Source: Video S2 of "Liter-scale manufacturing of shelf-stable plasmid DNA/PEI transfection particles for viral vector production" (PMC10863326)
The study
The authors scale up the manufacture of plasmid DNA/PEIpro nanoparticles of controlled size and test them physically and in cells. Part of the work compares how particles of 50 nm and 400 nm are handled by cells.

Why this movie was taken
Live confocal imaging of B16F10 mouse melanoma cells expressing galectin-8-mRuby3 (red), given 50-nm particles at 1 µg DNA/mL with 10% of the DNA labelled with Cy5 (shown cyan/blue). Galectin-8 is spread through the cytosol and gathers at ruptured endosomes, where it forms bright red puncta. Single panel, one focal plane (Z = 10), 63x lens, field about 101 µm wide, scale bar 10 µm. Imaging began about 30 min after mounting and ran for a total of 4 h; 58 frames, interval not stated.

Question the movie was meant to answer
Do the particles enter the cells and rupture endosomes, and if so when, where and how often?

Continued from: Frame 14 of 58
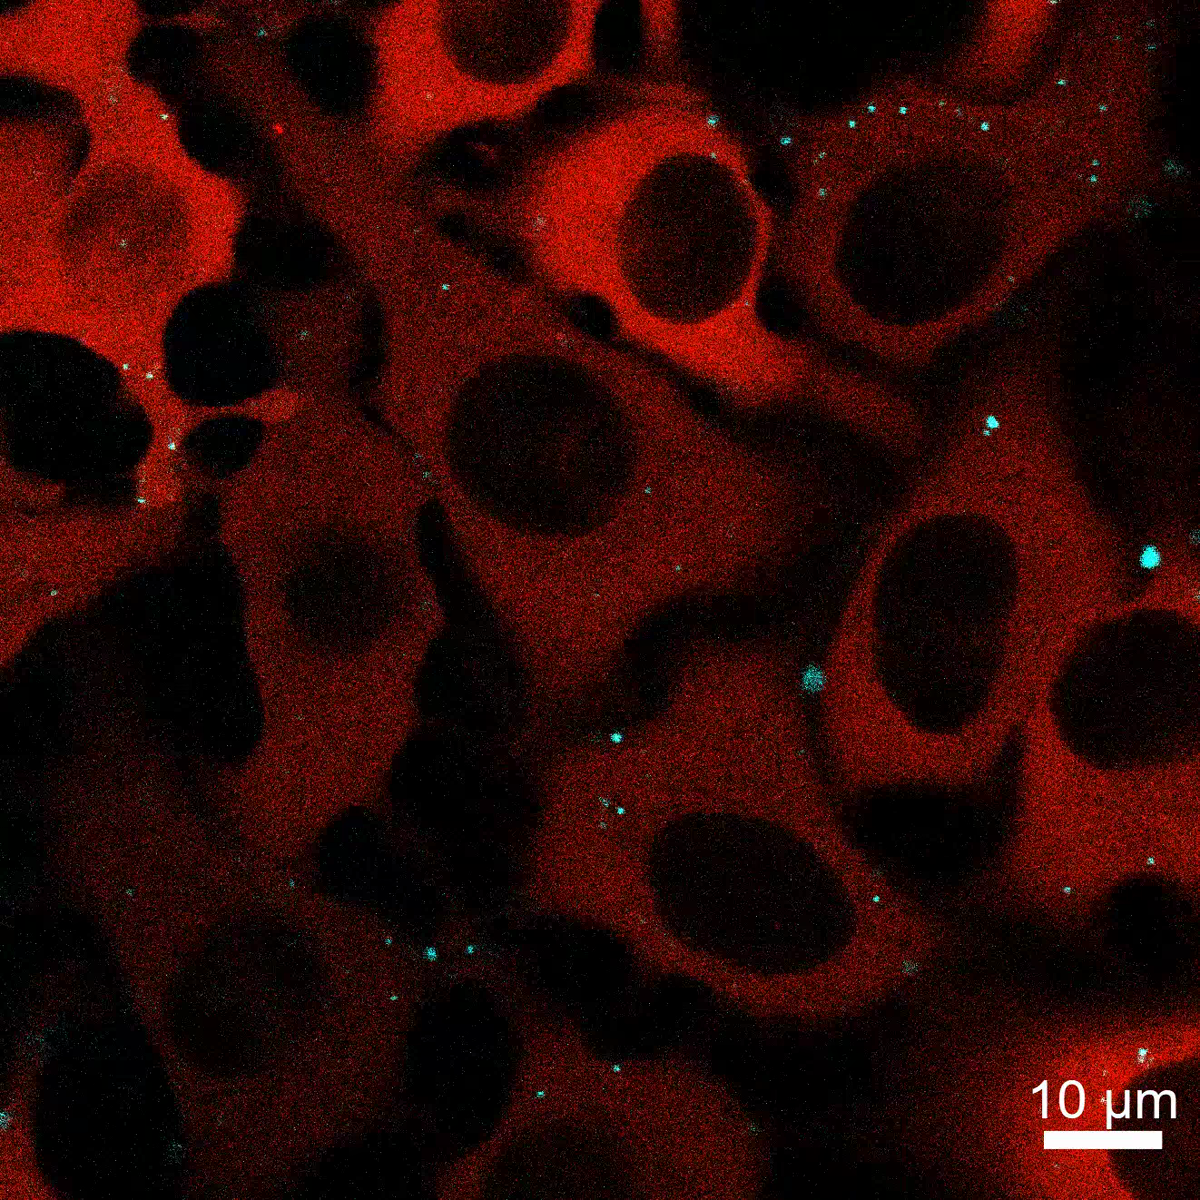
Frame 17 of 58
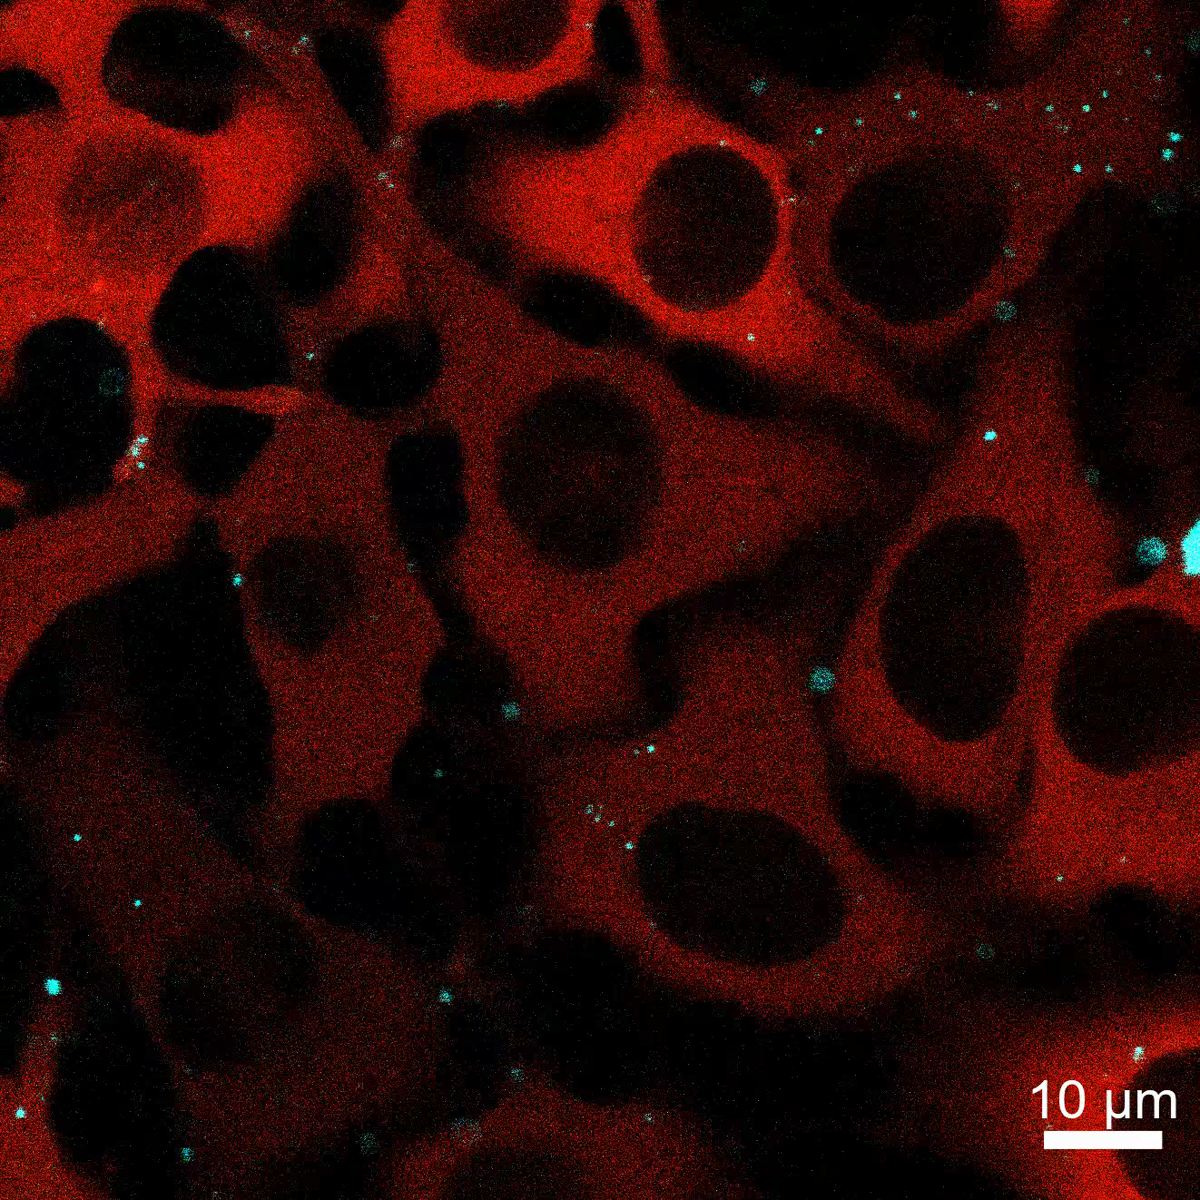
The damaged endosome in the central cell's thin extension is probably still galectin-8-positive for two more frames, and at first DNA is again close to it. A compact galectin-8 punctum reappears 2–4 µm from its last position, first partly overlapping Cy5 and then with the nearest clear Cy5 about 4 µm away. In the current frame Cy5 spots remain in the extension without a distinct galectin-8 punctum. The coat may have dispersed or left the plane, so this does not show repair or DNA release.

The bright left cell is a new candidate: a small galectin-8 spot with Cy5 nearby appears and another follows about 6 µm away, closer to the nucleus and without overlapping Cy5, but its high cytosolic background makes both uncertain. In the same cell, Cy5 spots strung along the withdrawn tail gather into a cluster about 3 µm across, still without clear galectin-8, so they may still be outside or in intact endosomes.

This cell meanwhile extends a lobe roughly 6 µm toward the central cell, whose nucleus shifts away by about 4 µm as gaps between neighbours widen. A large aggregate at the field edge triggers no visible galectin-8 response.

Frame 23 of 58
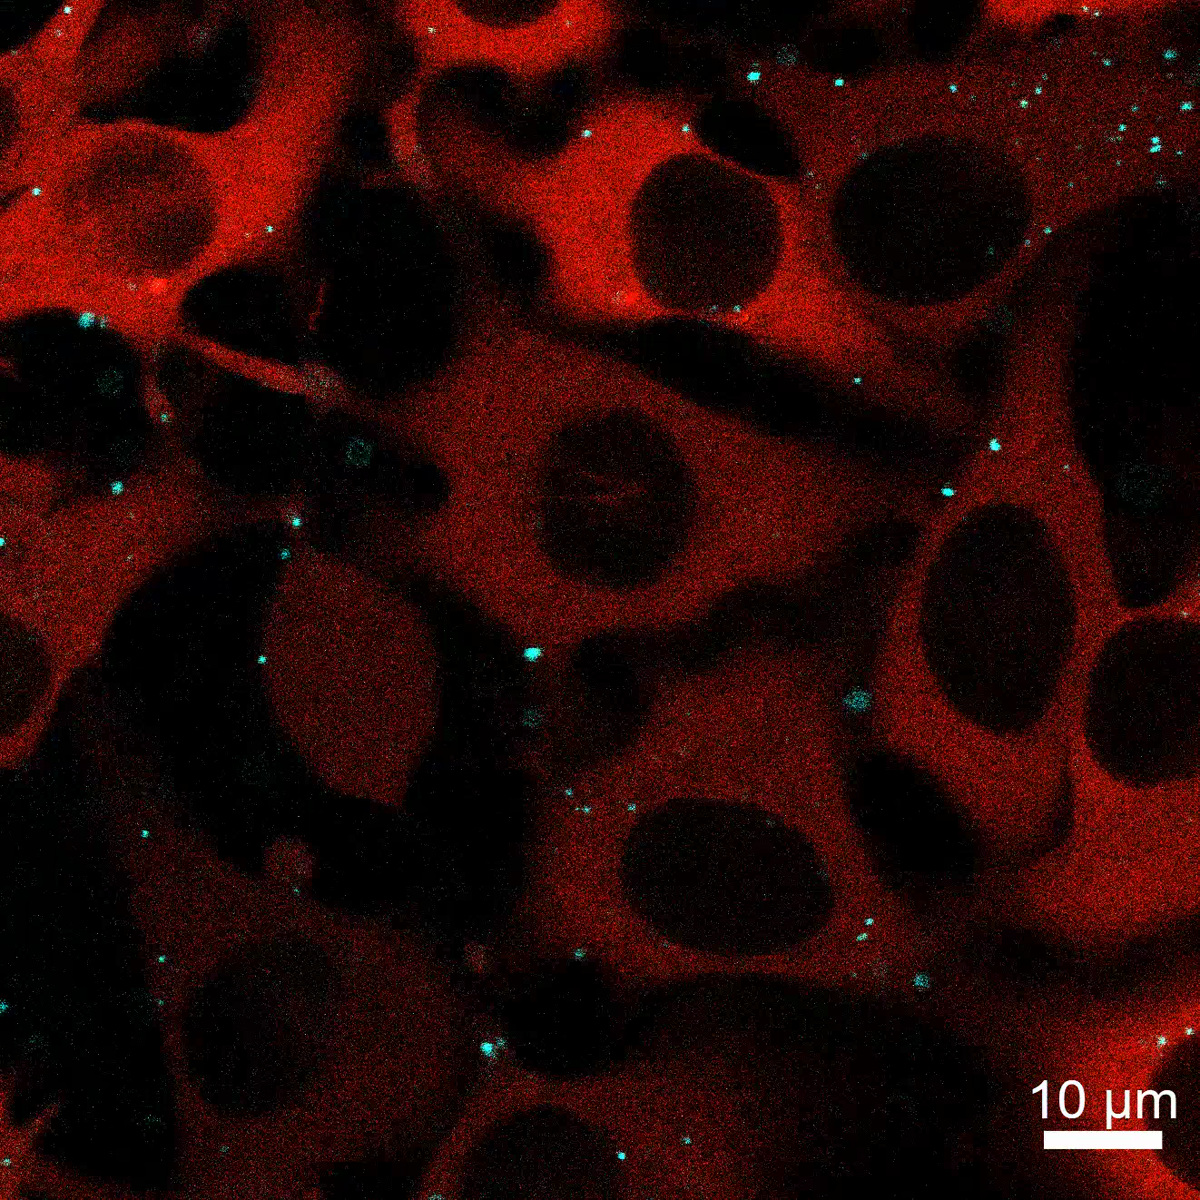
Endosome damage now shows in two cells. The bright left cell keeps a galectin-8 punctum between its nucleus and its edge through all six frames of this interval, roughly 20 min if evenly spaced, without overlapping Cy5. This confirms the candidate there; shifts of up to 5 µm leave open one wandering endosome or two. In the central cell, Cy5 first lies outside the nucleus with no punctum. One frame later, galectin-8 gathers about 3 µm from a Cy5 spot and 6 µm from the nucleus. By the next, two small puncta lie 2–3 µm from the nucleus, with Cy5 about 1.5 µm from one, consistent with dynein transport or a second rupture. One persists a further frame without clear Cy5, then is lost, though focus could shorten its life. In the bright upper cell, a patch beside the nucleus in two separate frames is only a candidate.

The dim neighbour to the left abruptly loses its dark nuclear zone within one frame and contracts to a smooth lens about 14 by 21 µm. It may be rounding for mitosis, with galectin-8 entering after nuclear envelope breakdown, but no chromosome plate is visible, so its nucleus may simply have left the plane.

A bright streak within the central cell's nucleus is probably cytosol in an envelope fold, not an endosome. That cell also withdraws its thin extension, widening the gap.

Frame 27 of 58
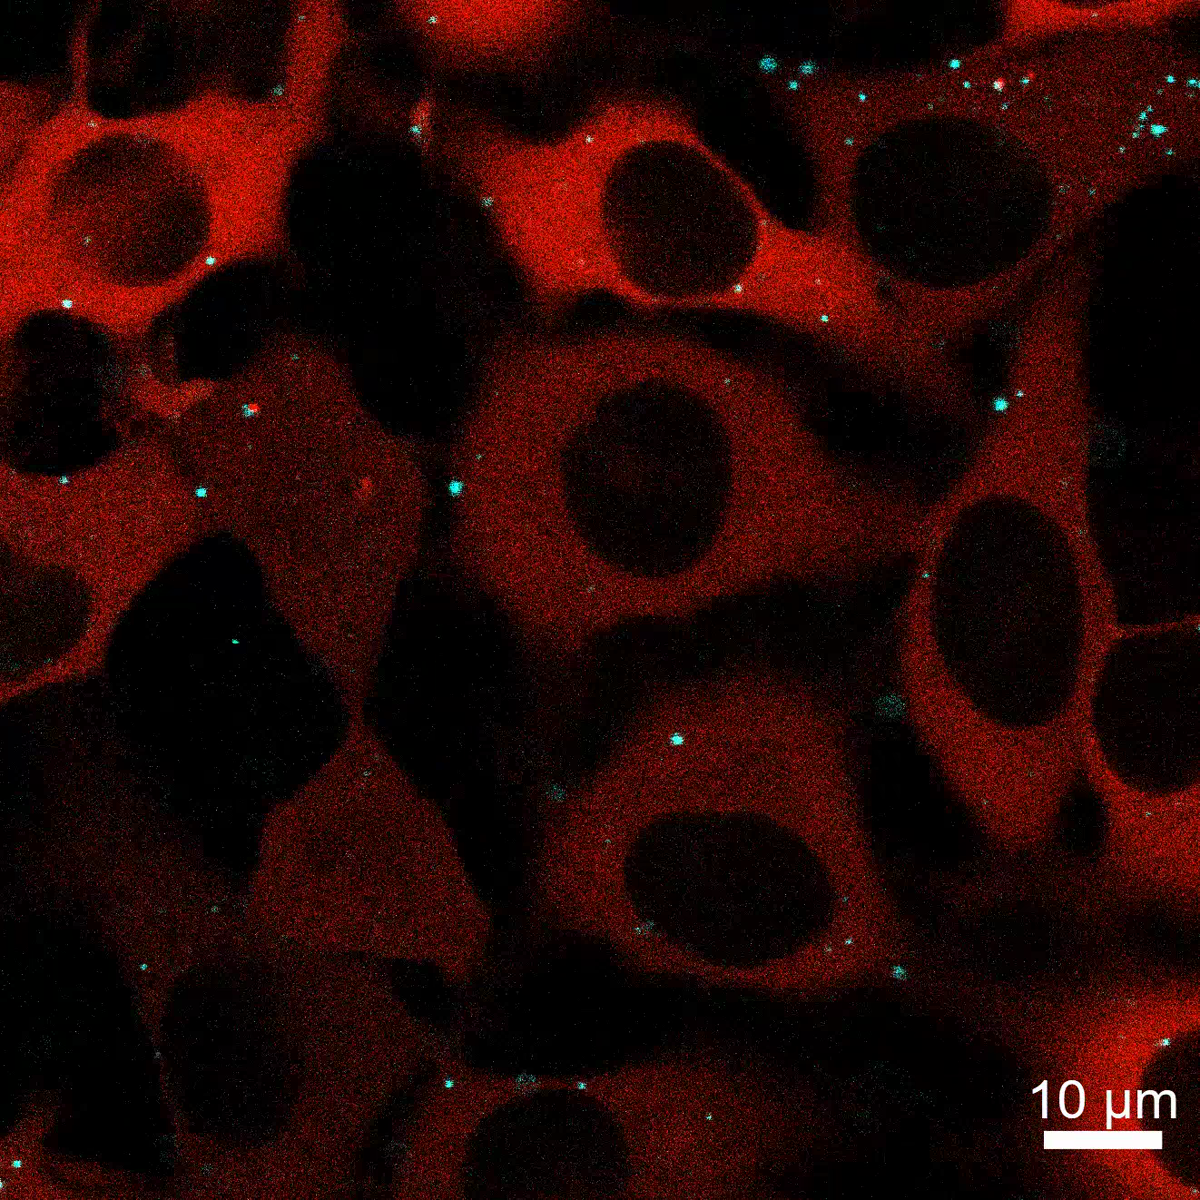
The rounded dim cell has divided, confirming mitosis, which the previous note left open. It stays a smooth lens for one more frame, then separates into two bodies by the next, within roughly 4 min if frames are evenly spaced. An actomyosin ring probably made the cut, though no furrow is caught. The daughters respread quickly: the upper one grows from about 13 to 20 µm wide in two frames. They now meet at a narrow neck, perhaps a remaining intercellular bridge. Galectin-8 still fills both without a dark nucleus, so nuclear exclusion may not be restored, or the nuclei lie out of plane.

The upper daughter now holds a galectin-8 punctum directly against Cy5-DNA, and a weaker one about 12 µm away without clear Cy5. These endosomes may have ruptured after division or been inherited already damaged.

The particle-rich upper-right cell also shows galectin-8 gathering over successive frames, ending as two puncta with Cy5 about 2.5 µm apart. Rupture has reached more cells, yet most Cy5 spots remain galectin-8-free.

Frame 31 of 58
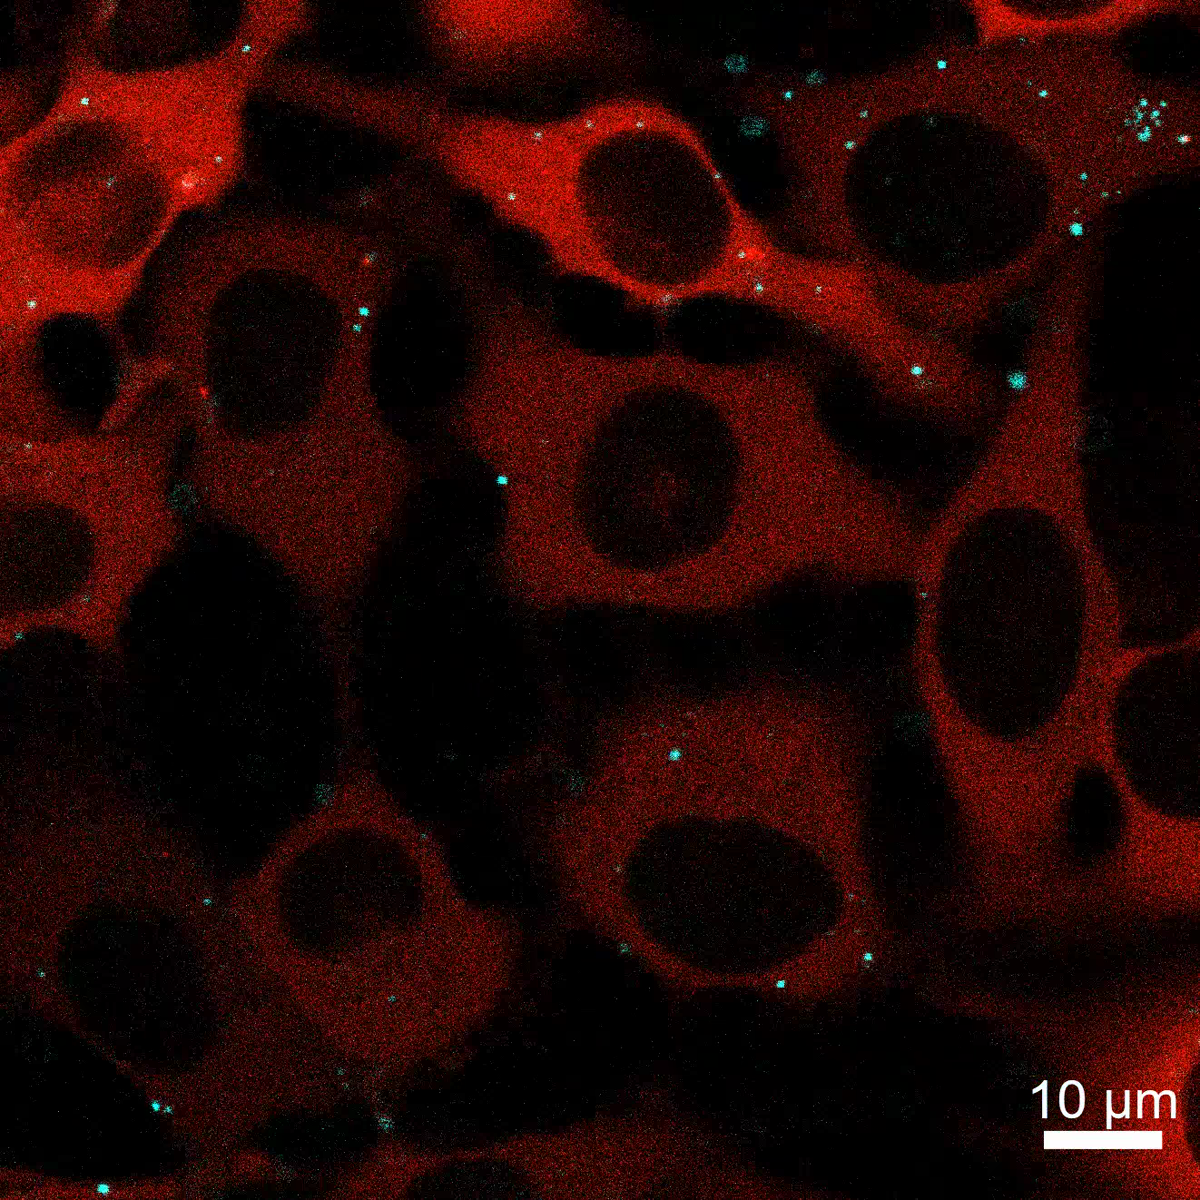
Both daughters rebuild their nuclei, which settles the earlier question about nuclear exclusion. Galectin-8 dims faintly in the nuclear zone of each one frame after the last note, clearly by the next, and sharply now. The nuclear envelopes have probably sealed, with galectin-8 export helping to clear them. The neck thins to a barely visible thread as the cell bodies draw about 15 µm apart, so abscission cannot be timed.

Endosome damage continues in the upper daughter. Galectin-8 puncta appear in every frame except possibly the weakest signals, but at changing positions. The current frame shows two on opposite sides of the new nucleus, each within about 1 µm of Cy5-DNA. They may be the same moving endosomes or new ruptures. In the bright upper cell, a punctum forms beside the nucleus where the cell narrows into its process, faint in the previous frame and clear now, with Cy5 within about 1 µm; it lies on the other side of the nucleus from the earlier candidate. The bright cell at the upper left, which already had a punctum, gains a broader patch in the current frame. The upper-right cell keeps one Cy5-overlapping punctum for three frames before it leaves the plane, and its large Cy5 cluster still shows no clear galectin-8 coat.

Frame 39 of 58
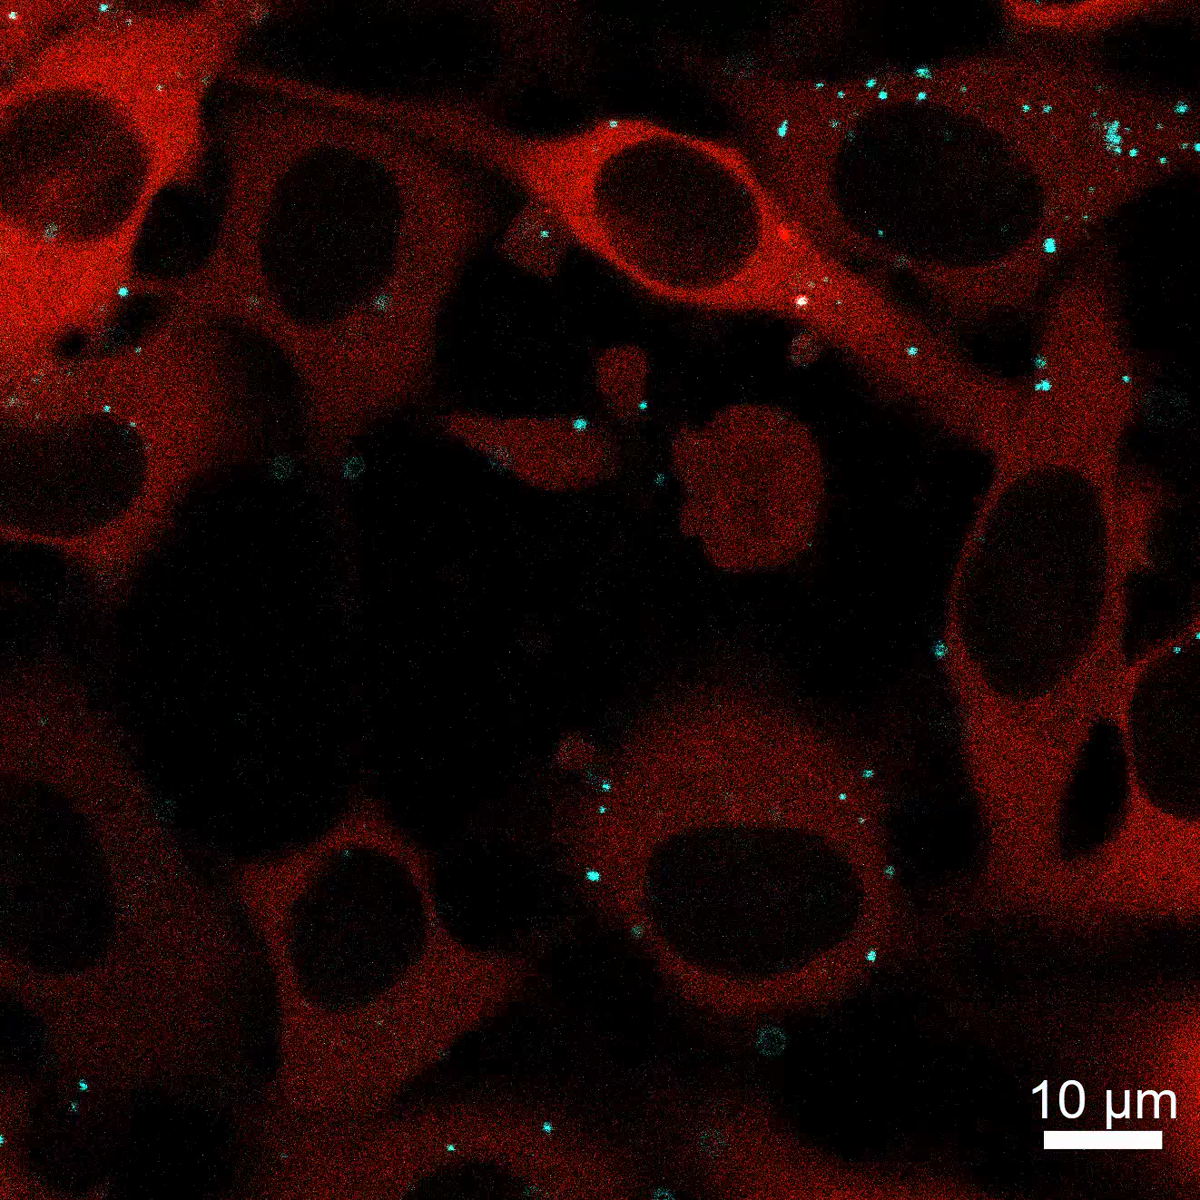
The central cell has entered mitosis and is probably now dividing. Galectin-8 first seeps into its nuclear zone as the nuclear border blurs; the cell then rounds to a smooth body about 21 µm across with no dark nucleus, as expected after envelope breakdown and cortical stiffening. The earlier streak in that nucleus may have been an envelope fold preceding this. The rounded cell holds for several frames, roughly 20 min if evenly spaced, then within one frame gives way to a lobed body about 13 µm wide, a wedge and a smaller fragment. Cytokinesis with blebbing and tilted daughters fits, but apoptotic fragmentation would look similar until nuclei reform. No clear galectin-8 coat accompanies this change.

In the upper bright cell, the punctum beside the nucleus is followed in every frame, more than 30 min if evenly spaced, with Cy5 no longer close in later frames. Such a coat can therefore outlast any visible DNA there. In the last two frames a second punctum, overlapping Cy5, appears a few micrometres away. The upper-left cell's patch sharpens into a Cy5-associated punctum for several frames, then is lost. The upper daughter's puncta become small and intermittent, some with Cy5. Cy5 increasingly lines the upper-right cell, still mostly without rupture.

